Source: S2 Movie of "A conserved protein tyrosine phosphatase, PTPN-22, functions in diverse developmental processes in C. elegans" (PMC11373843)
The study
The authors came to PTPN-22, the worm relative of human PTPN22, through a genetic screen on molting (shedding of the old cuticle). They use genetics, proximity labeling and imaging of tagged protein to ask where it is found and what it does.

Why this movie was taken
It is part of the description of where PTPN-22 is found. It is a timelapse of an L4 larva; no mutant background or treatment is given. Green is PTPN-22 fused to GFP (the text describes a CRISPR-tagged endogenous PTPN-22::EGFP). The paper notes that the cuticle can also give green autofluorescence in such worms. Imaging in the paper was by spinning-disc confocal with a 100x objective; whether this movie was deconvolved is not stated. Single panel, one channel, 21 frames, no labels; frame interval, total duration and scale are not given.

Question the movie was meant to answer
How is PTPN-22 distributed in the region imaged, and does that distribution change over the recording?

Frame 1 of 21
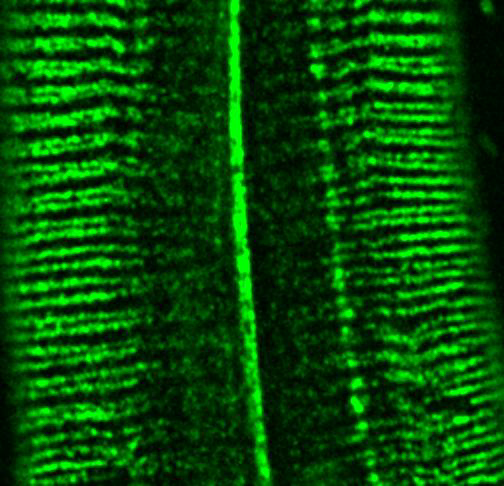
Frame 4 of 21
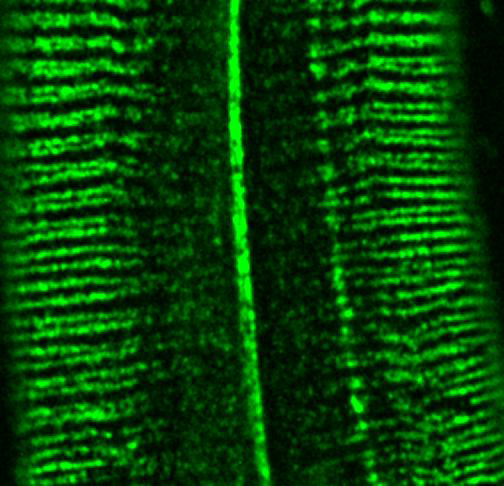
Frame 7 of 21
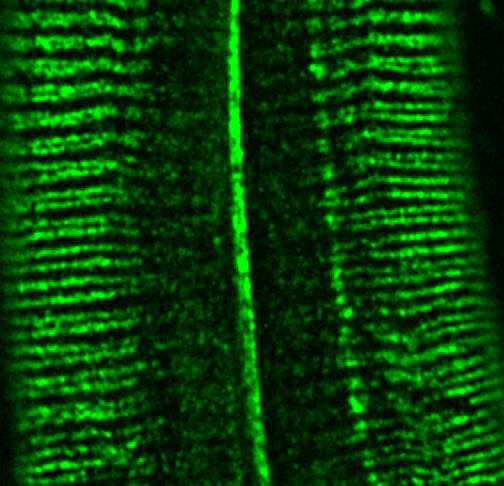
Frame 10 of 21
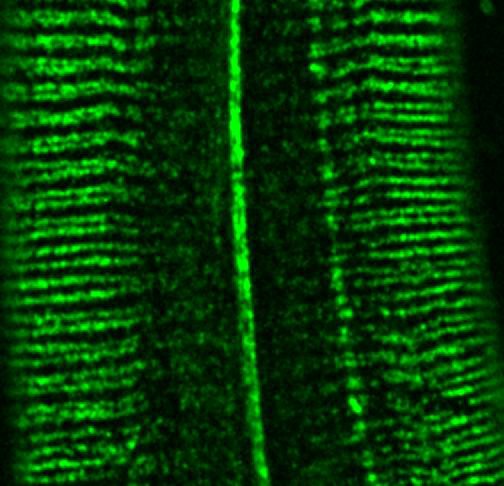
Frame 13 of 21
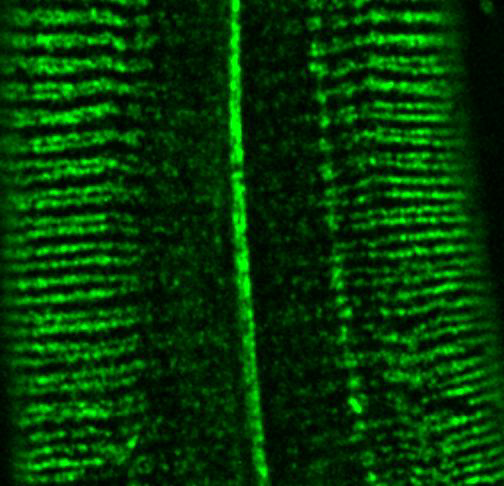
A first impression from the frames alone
The beaded line has about one bead per pair of circumferential bands, joined by oblique strands. Seen: in the close-ups, beads recur at about the same interval as the band pairs of the neighbouring flank. Many beads lead into a short, granular, oblique strand that meets a band or pair at the flank's edge. The match holds in frames 1, 12 and 21. Established: epidermal attachments along touch receptor axons are discrete and repeat along the axon, and the cuticle annuli also set a periodic pattern. Inference: the row is probably a longitudinal structure built in step with the annular pattern, such as axon attachments or a row of membrane folds, and unlikely to be an ordinary cell junction, which would be continuous. If the beads are PTPN-22, the phosphatase would sit at a second, annulus-registered adhesion. The earlier notes described the row but not this register.

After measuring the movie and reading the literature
Phosphatase beads follow the probable touch-neuron attachment line
In two movies of worm larvae, the phosphatase PTPN-22 forms a row of dots, on average one per body ring, along a line where a touch-sensing nerve is probably, though not yet provenly, fastened to the skin.

The tests that would settle what this row is, a touch-neuron marker, animals without touch neurons and an untagged animal, cannot be run on this material. What follows is a firm pattern with an inferred identity.

A worm's skin is pinned to the muscle beneath by bands of hemidesmosomes, and similar attachments fasten touch-sensing axons running through the skin. The paper places PTPN-22 in stripes over muscle. The first reader saw a beaded line beside the stripes and proposed that it keeps step with them.

The line is seen in 2 of 2 movies. In S2 its pattern persists (r = 0.90 between first and last frame), and it has 18.3 annulus-scale cycles against 17-20 in the flank. The case there is moderate: raw maxima number 23-26 because beads split, and phase is lost at middle distances unless the oblique strands are followed (0.74). In S1 it is strong: 51.0 cycles against 50.7-51.7 in the same-side stripes, locking 0.74-0.87 and beyond all 500 surrogates, but 0.09-0.14 with the other side. Phase creeps 0.15-0.2 cycle with no slip over 51 annuli, so the reader's drift refutation is passed. One result limits its meaning: columns seamward of the row also lock (0.59-0.66), so the register reflects the annular pattern generally.

What is the line? In S1 it lies between seam and ventral muscle, on the anus side, in the posterior body, with nothing at the dorsal mirror. That is the course of the PLM touch neuron. In 1 of 4 Fig 4B panels, uncommented, red PTPN-22 dots lie along a one-sided LET-805 line apart from muscle, which speaks against green autofluorescence. The other three panels and Fig 3F show no distinct row, though views and stages differ. PMC6952388 showed VAB-10a and LET-805 as periodic puncta along PLM at L4. I put touch-axon attachment at about 70%; a neuron-free edge of the muscle attachment field is the main rival. Membrane folds, the reader's alternative, fit poorly.

The structure is known. New, as far as I could find, are PTPN-22 in such a row and its measured step with muscle stripes. The passages read do not discuss it, and a 2026 paper that may treat periodicity was not available. Any function in axon maintenance is untested.

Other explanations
1. Lateral edge of the muscle hemidesmosome field, no neuron involved: about 18%. For: strands and stripes reach the row; register is shared with neighbouring columns. Against: row brighter and separate from muscle stripes, one-sided in S1, and a LET-805 line apart from muscle in Fig 4B.
2. Furrow-linked cuticle autofluorescence: about 6%. For: the paper marks it; no untagged control; register is what cuticle would give. Against: a similar row in mScarlet, by eye in one panel; one-sided bright row in S1.
3. Meisosomes or other membrane folds: about 4%. PMC10010689 describes irregular shapes with no preferred direction over the lateral epidermis, unlike one registered row.
4. Ordinary seam or hyp7 junction: about 2%. The smooth central line is the seam-line candidate; this row is separate and discontinuous.
5. Deconvolution or compression beading: may sharpen beads, but would not give register over 51 annuli in a second, hazier recording.

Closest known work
Nearest: PMC6952388 (Nat Commun 2020; opened, passages). VAB-10a::GFP and LET-805::wrmScarlet are periodic puncta along PLM at L4, continuous in day-1 adults. Same: stage, periodic row of hemidesmosome attachments. Left as new: PTPN-22 in such a row, and the measured same-side register with muscle stripes (their spacing was by autocorrelation in the passages read; supplementary figure not seen).
PMC13405217 (J Cell Sci 2026; opened, passages): LET-805 attachment controlled by AGEF-1/RAB-35; no phosphatase in the passages returned.
PMC10010689 (eLife 2023; opened, passages): MUP-4::GFP at ALM and PLM attachments; meisosomes complementary to hemidesmosomes.
PMC12778042 (Sci Adv 2026): tried, not available; may contain the register result.

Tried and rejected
A first straightening of S1 lost the seam line and was discarded, then redone with a guided trace. Peak counts in S2 gave an irregular spacing, so annulus-band phase was used. Fixed-height phase in S2 fails at +40 to +80 px. The hope that register would be specific to the row failed: seamward columns lock too. Drift, saturation and fading do not explain the row; frames 16-21 shift 7 px at the row and 11 px at the flank, i.e. movement with local deformation. Membrane folds, ordinary junction and autofluorescence were rejected as main readings, not excluded.

